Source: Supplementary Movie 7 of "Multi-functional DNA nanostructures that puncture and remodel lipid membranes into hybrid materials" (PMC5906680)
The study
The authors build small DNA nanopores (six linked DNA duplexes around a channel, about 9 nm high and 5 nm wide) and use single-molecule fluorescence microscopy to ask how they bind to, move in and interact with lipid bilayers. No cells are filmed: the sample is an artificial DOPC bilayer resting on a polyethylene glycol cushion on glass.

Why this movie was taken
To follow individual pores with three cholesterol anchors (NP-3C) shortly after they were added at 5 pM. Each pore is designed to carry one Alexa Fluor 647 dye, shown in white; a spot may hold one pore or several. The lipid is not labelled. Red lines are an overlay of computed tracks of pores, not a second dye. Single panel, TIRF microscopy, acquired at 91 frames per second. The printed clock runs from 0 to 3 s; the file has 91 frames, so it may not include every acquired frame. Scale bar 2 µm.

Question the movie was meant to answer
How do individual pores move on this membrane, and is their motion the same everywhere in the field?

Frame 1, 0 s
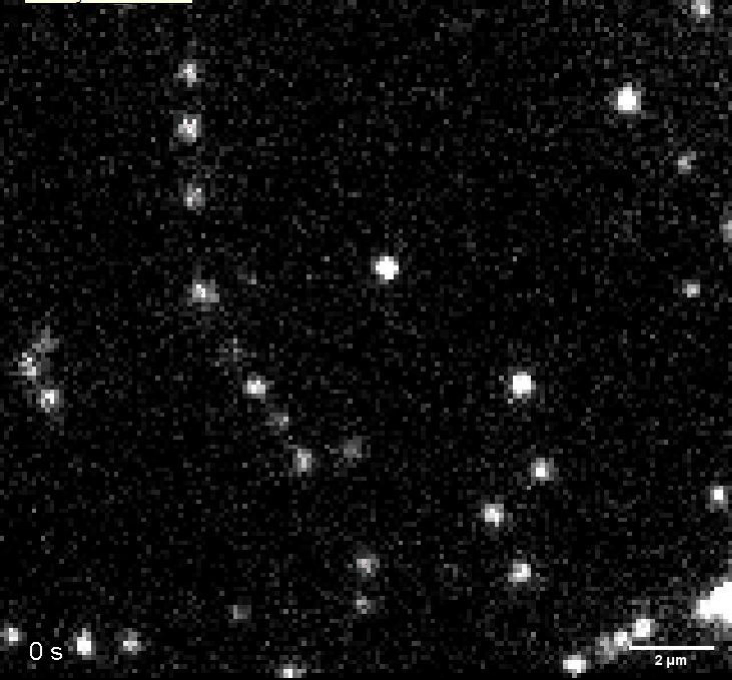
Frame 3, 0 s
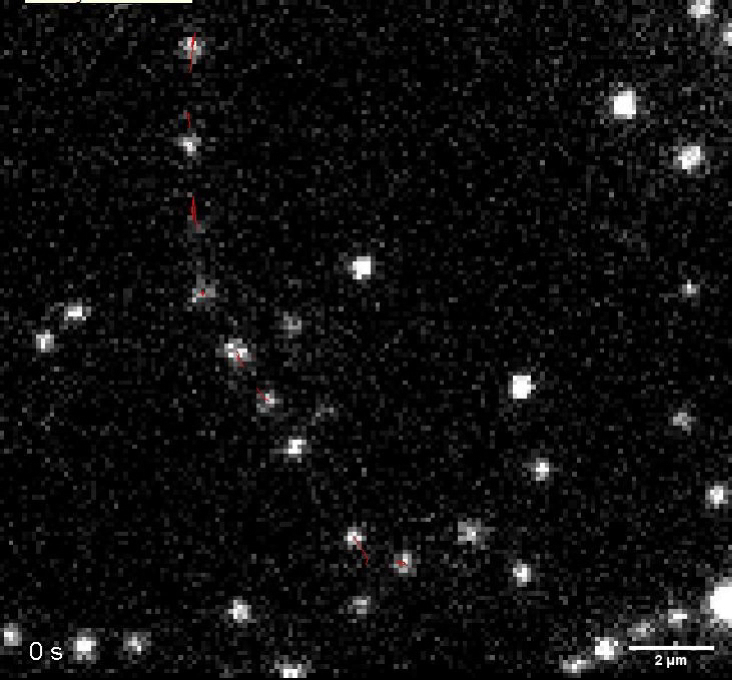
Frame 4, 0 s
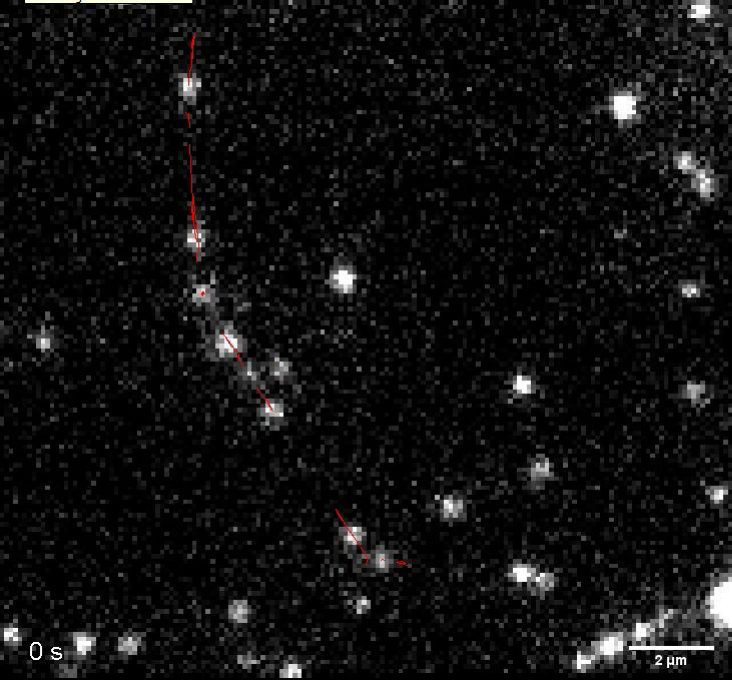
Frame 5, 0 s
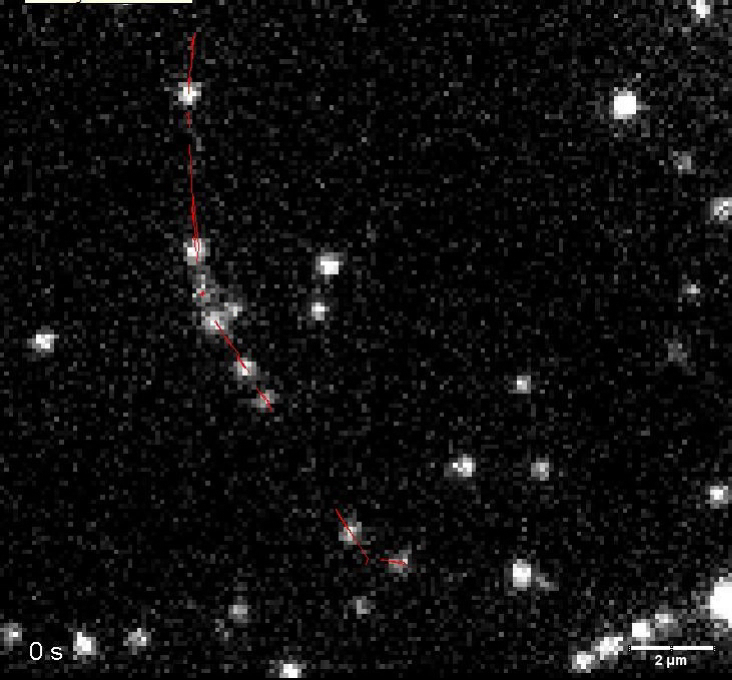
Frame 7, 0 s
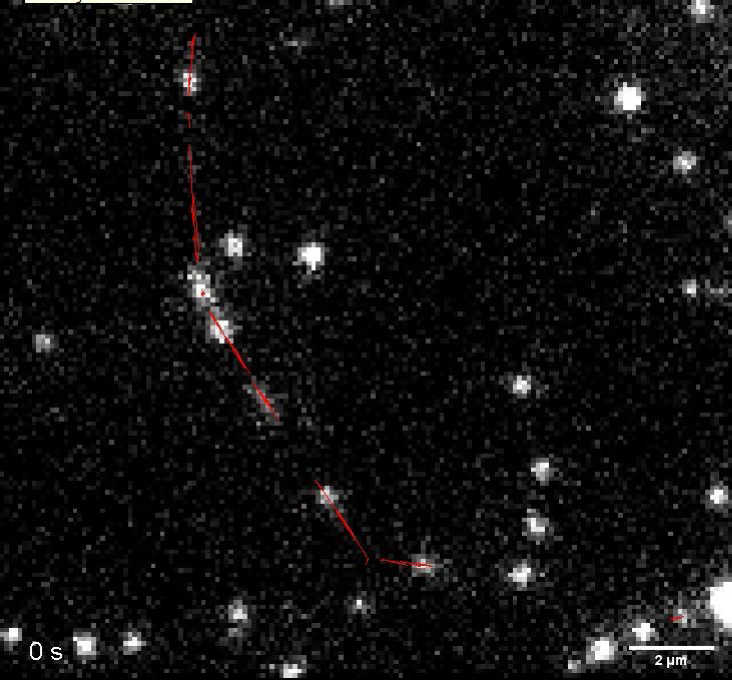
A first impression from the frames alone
Pores are retained in the lane and no clear exchange with the flat bilayer is seen. Frames: free pores come within about 0.4-1.3 µm of the lane several times and turn away or are lost, and no lane pore is seen walking out sideways although lane pores keep moving lengthwise. Inference: the lane and the flat sheet may be joined only at rare necks, or not joined along their length, so the lane is a separate compartment rather than a preferred path on the same surface. Retention together with the high lane density would suggest either binding directly from solution or one-way capture.

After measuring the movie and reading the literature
No clear pore exchange at a lipid tube
In one three-second film no DNA pore was clearly seen moving sideways between a thin lipid tube and the flat membrane, but the film is too short to show a barrier, and the authors already report that such tubes join the flat membrane at only a few places.

The movie cannot by itself show that the tube is closed to pores in the flat membrane. Free pores are sparse and jump about 1 µm per displayed frame, and a fully open line would give only about one to five one-way crossings in all 91 frames. The tests that would decide, full-rate tracks or bleaching this lane, cannot be run on this file.

Within that limit, the first reader saw correctly that no exchange is clear: I count 0 unambiguous sideways entries or exits for this one tube. The record is not clean. Of about 17 free detections within 1 µm of the lane (hand count), five vanish and two appear without a partner. Vanishing far from the lane is 17%, so this is no evidence for capture. Spots left, right and left of the lane in frames 11-13 may be one pore crossing beneath it, or unrelated pores. One pore touches the lane in frame 5 and a spot is back on its own side in frame 7. Lane detections scatter 0.058 µm sideways, but within a cut of 0.25 µm that I imposed.

The better test is Movie 8, one bleached tube. The flat sheet beside it is half recovered at frames 9-11 in 7 of 7 segments; the tube follows from left to right at frames 11, 14, 16, 22, 26, 30 and 28. A tube open along its length should refill with the sheet. Two measurements blunt this: the leftmost segment kept some signal after bleaching, and the last segment recovers slightly before its neighbour. It is also a lipid tracer in another tube, so extending it to pores here is inference.

The paper already reports this. It describes sparse contact points, pores bouncing off and stably anchored tube pores, plots recovery against distance, and Fig. 6a-b appears to show this tube. The review file adds that one tube did not recover. The nearest outside paper I opened, PMC9687397, reports that short tubules recover with the sheet and rare long ones are typically disconnected. What is left as new is a rough count with its low power.

Capture and binding from solution are not supported; unbound pores were washed away before imaging. Movie 9, the authors' bouncing example, I could not test, because my tracker excluded the tube. A pore-poor halo beside the tube is strong in Movie 10, but the second dye is depleted there too and Movie 11 does not show it; a localisation artefact is likelier. The finding is real in kind, weakly tested here, and already published.

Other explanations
1. Short sampling alone explains the lack of crossings, whatever the tube is: about 40%. For: 1-5 crossings expected. It can be true together with sparse joining.
2. Flat-sheet pores pass beneath the tube without exchange: about 45% as an added feature. For: frames 11-13; dye diffuses beneath tubes in the paper. Against: the paper says pores bounce off; the left side holds far fewer free pores (ratio 0.22, 0.11-0.41), though density is patchy.
3. Preferred path on one continuous surface: about 5-10%. For: the seven unresolved near-lane events. Against: lipid recovery along the Movie 8 tube.
4. One-way capture from the sheet: about 10%. For: about 5 of 17 lost near the lane; right-side density 0.5-2 µm over 2-5 µm is 0.58 (0.23-0.90). Against: no fall toward the lane (0.5-1 over 1-2 µm is 1.18, 0.57-1.52); frames 1-15 show no depletion (0.062 at 0.4-1 µm against 0.054 at 2-3.5 µm).
5. Direct binding from solution during filming: about 5%. Against: Methods describe washing before imaging. Binding during the earlier incubation is not excluded.

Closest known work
PMC5906680 (source; passages, Fig. 6, Supplementary Figs. 8-10 and review passages opened): same experiment and same conclusion of sparse connection, bouncing and stable tube association. Left as new: only a rough count (0 clear exchanges, 7 unresolved events) with a statement of its low power.
PMC9687397 (passages opened; nearest outside the source): salt-induced tubules on supported bilayers; short ones recover with the flat sheet, rare long ones are 'typically disconnected'. Same connection question; no DNA pores and no single-pore tracking.
PMC3183067, PMC4262254 and PMC4739495 (found in a check, not opened): leads only, on tubular diffusion bias and on dendritic spine necks.

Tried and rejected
Absence of crossings as proof of a barrier: rejected, too little power. Narrow lane scatter as proof of retention: weakened, since the 0.25 µm cut builds it in. Fewer pores on the left as a fence: not accepted, one field with patchy, time-varying density. Capture from near-lane losses: about 5 of 17 against 17%, not clear. Movie 9 as a test of crossing: dropped, because my tracker ignored the tube and the 0.11 µm beside it, so a crossing could not have been found. In 210 of 262 kept frames that pore covers about 1.5 x 2.1 µm, and its MSD is 0.75 µm² at 4 s and 0.69 at 7.5 s; the same tracker limits can add to this, so restriction on all sides is only suggested. After about frame 529 the authors' track is gone and my brightest spot sits at the tube: entry, bleaching or another pore cannot be told apart. Low-threshold detections were dropped as mostly noise on the left.

